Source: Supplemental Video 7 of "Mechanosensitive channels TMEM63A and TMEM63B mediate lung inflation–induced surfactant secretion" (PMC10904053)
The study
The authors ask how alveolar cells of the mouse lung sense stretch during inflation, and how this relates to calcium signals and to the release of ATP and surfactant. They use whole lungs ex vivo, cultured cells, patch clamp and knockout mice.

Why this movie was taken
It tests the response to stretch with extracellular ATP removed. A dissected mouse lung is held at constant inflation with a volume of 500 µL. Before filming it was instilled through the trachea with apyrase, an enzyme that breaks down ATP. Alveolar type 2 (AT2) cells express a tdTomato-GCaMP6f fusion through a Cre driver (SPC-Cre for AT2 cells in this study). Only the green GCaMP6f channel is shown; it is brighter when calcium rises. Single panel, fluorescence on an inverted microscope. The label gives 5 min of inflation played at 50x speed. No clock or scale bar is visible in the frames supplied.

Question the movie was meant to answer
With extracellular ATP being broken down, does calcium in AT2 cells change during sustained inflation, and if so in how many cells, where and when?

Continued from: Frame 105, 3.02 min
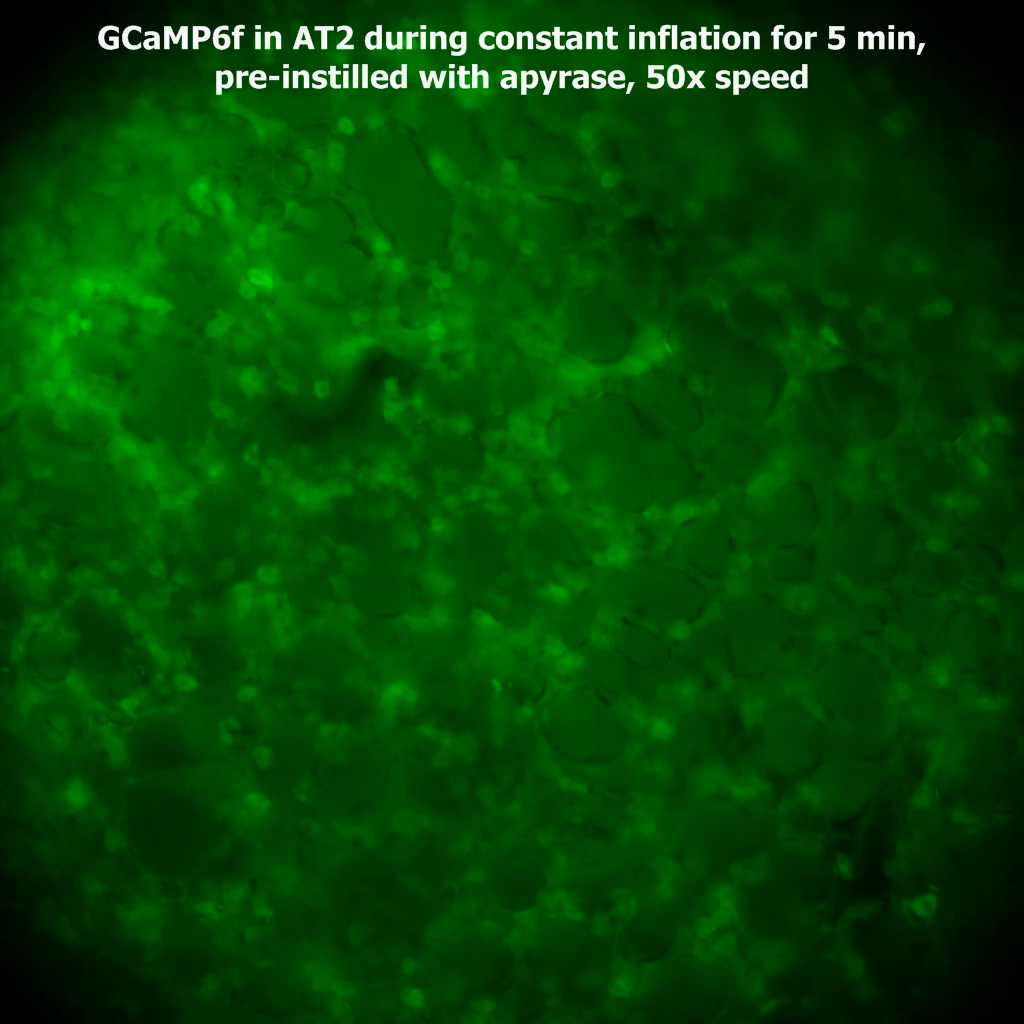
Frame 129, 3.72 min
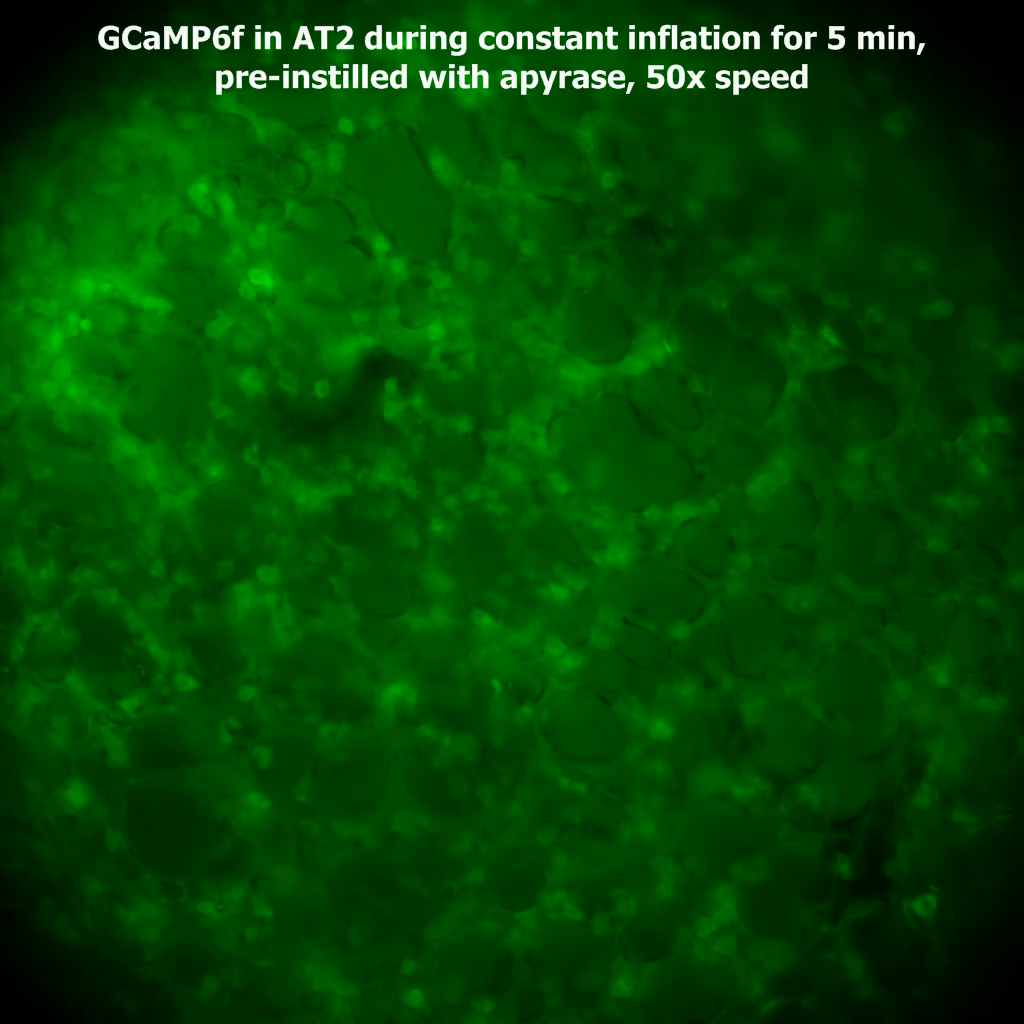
AT2 calcium stays near its starting level through another 42 seconds of held inflation. The cell that fired at 2.27 min does not fire again, the bright pair beside an airspace and the ring-shaped cells near it show only flicker, and no new AT2 cell joins in along the alveolar walls. The walls stay in place while the borders of some airspaces become slightly more distinct, perhaps as liquid redistributes or focus shifts a little.

The quiet also says something about tissue health. In other work, overstretch can tear epithelial membranes; calcium floods the wounded cell, which may then leak ATP and dye. Here no followed AT2 cell brightens and stays bright, or abruptly loses its reporter, so this strain is probably not wounding them. The earlier responder also recovered within seconds, so at least one cell can still raise and clear calcium and its sensor works. Gross injury is thus a less likely reason for the near-silence, though one cell does not show that P2Y2 receptors across the population could still respond if ATP reached them.

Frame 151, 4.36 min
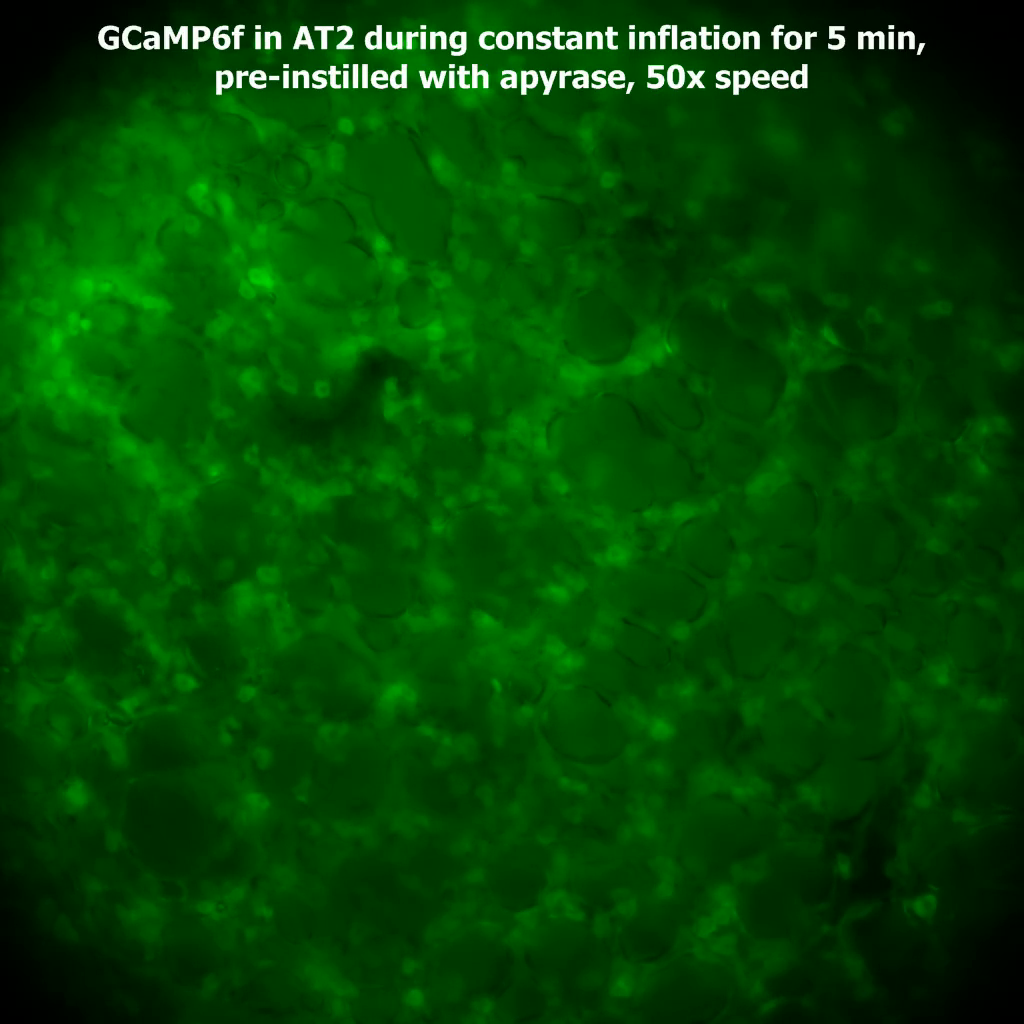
AT2 calcium stays quiet almost everywhere over another 38 seconds. At about 4.13 min a blurred patch between the bright pair and a dimmer cell brightens by roughly 8%, and more than half of that is lost within about 5 seconds. It has no clear cell outline, so it may be a small rise in a deeper AT2 cell or only flicker. The pair itself and the ring-shaped cells near it do not follow, and the cell that fired at 2.27 min stays at rest.

Apyrase acting on released ATP remains a good explanation for such sparse activity, but delivering it also put liquid into the airways. In other work, contact with an air-liquid interface can itself raise AT2 calcium and trigger ATP release, because surface forces strain the cell. Extra liquid in the alveoli could weaken that stimulus, or dilute ATP in a normally very thin lining layer, even without any enzyme activity. A lung instilled with the same volume of vehicle or heat-inactivated apyrase would separate these possibilities: calcium responses there would point to loss of extracellular nucleotides rather than to the instillation.

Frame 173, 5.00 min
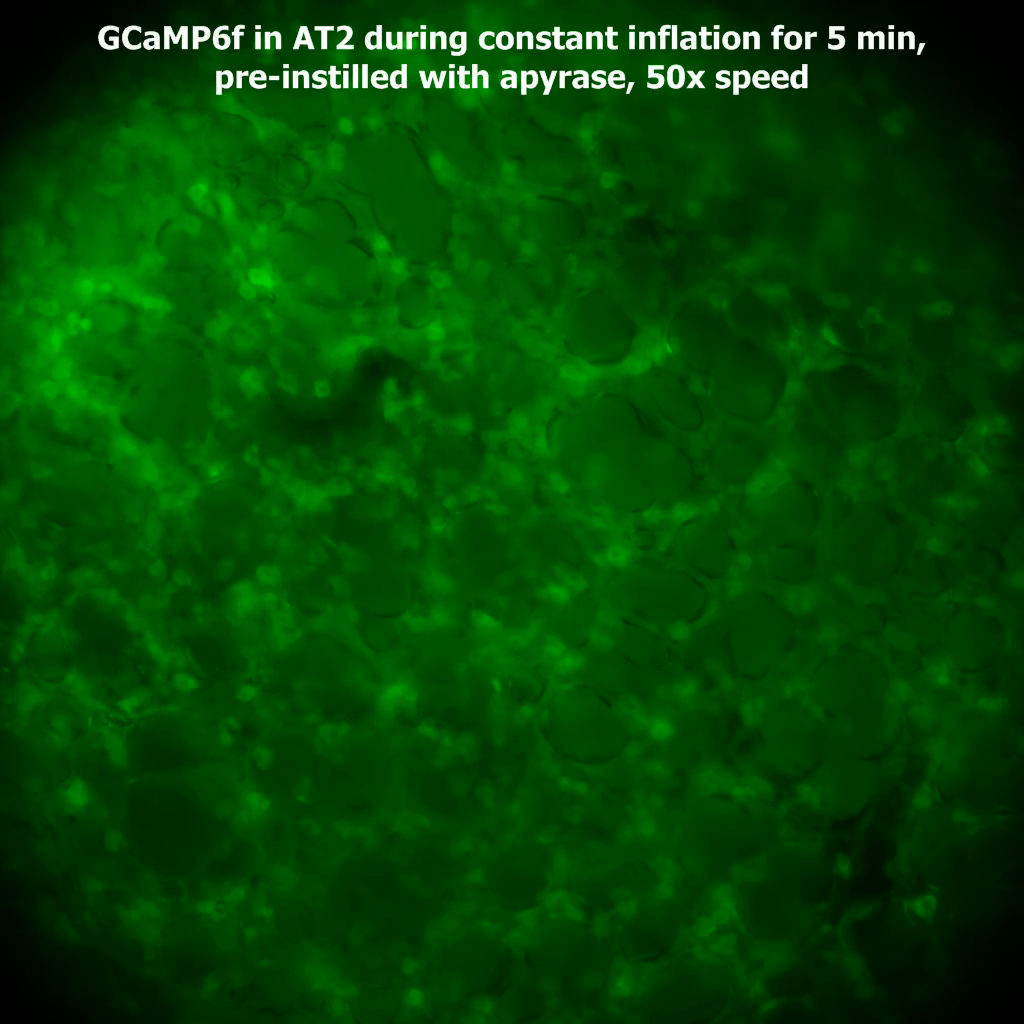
AT2 calcium stays near its starting level to the end of the recorded five minutes. The bright pair beside an airspace and the small ring-shaped cell nearby show only flicker over these last 38 seconds, no signal spreads between neighbours, and the alveolar walls stay in place while some airspace borders stand out more sharply. Across the recording only one AT2 cell has given a clear calcium transient, near 2.27 min, and it recruited no other.

The simplest reading is that held stretch drives few large AT2 calcium signals, and no spreading ones, once apyrase removes extracellular nucleotides, so ATP is probably the missing messenger for a wider response. The lone transient shows that some route to calcium survives. The reading rests on comparison with an inflated lung without the enzyme, which this movie cannot supply.

Earlier notes placed these cells near resting calcium, but GCaMP6f brightness alone fixes no absolute level. The fused tdTomato, not shown here, would help separate high expression from raised calcium in the brighter cells. Small rises below the sensor's useful range could also go unseen.

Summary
AT2 cells store surfactant in lamellar bodies and release it when calcium rises. In other work, stretched alveolar cells release ATP, which can raise AT2 calcium through P2Y2 receptors; apyrase should break that relay. Here GCaMP6f in the AT2 population stays within about 2% of its starting level from 0 to 5.00 min, with no wave between neighbours and no general lasting rise. The exception is one AT2 cell that fires at about 2.27 min, rises by roughly 20% and recovers by about 2.5 min without recruiting its neighbours. The brighter cells at the start are largely those at the end.

The alveolar walls barely move, but many airspaces slowly gain sharper, rounder borders, and some ring-shaped AT2 cells blur and lose their dim centres while others keep them. The alveoli may be slowly exchanging liquid for air, or the tissue may be drifting slightly through focus; part of the early sharpening may come from video compression. Small, slow brightness changes in single cells therefore cannot be assigned to calcium.

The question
Yes, but very rarely. During sustained inflation with apyrase, one AT2 cell gives a convincing calcium transient, beside a cluster of brighter cells, from 2.24 to about 2.5 min. A faint, blurred brightening of about 8% beside the bright pair at 4.13 min is uncertain. Lasting or spreading responses are unlikely. Rises of a few percent, signals in blurred deeper cells and responses before filming remain possible.

The movie does not show that ATP removal causes the near-silence. That needs an inflated lung given vehicle or inactive apyrase, and a final stimulus such as ionophore to show how many cells and sensors still respond.

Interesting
1. One AT2 cell fires alone although extracellular ATP is being degraded. Direct stretch-gated entry, an unlabelled AT1 partner coupled by gap junctions, residual ATP or spontaneous release could explain it; one event cannot choose. AT2 cells in this study's movie before ventilation are also almost silent, so a chance event is plausible. Event rates with apyrase, with and without inflation and a gap-junction blocker, would test this.

2. Airspace borders sharpen and round up over minutes while AT2 calcium stays mostly quiet. Air may be entering liquid-filled alveoli as instilled liquid spreads or is absorbed. If new air-liquid interfaces really form, they may excite few AT2 cells without extracellular ATP, although contact with such an interface raises AT2 calcium in other work. This is speculative, and focus drift could contribute. Z-stacks with a labelled instillate, imaged with calcium and with active or inactive apyrase, would separate these.

3. Brightness differs between AT2 cells and mostly persists for five minutes. Unequal expression, depth or resting calcium could each explain it; I favour the first two, with moderate confidence. The GCaMP6f to tdTomato ratio would largely correct for expression and depth, and calibration with ionophore at zero and saturating calcium would test resting level.

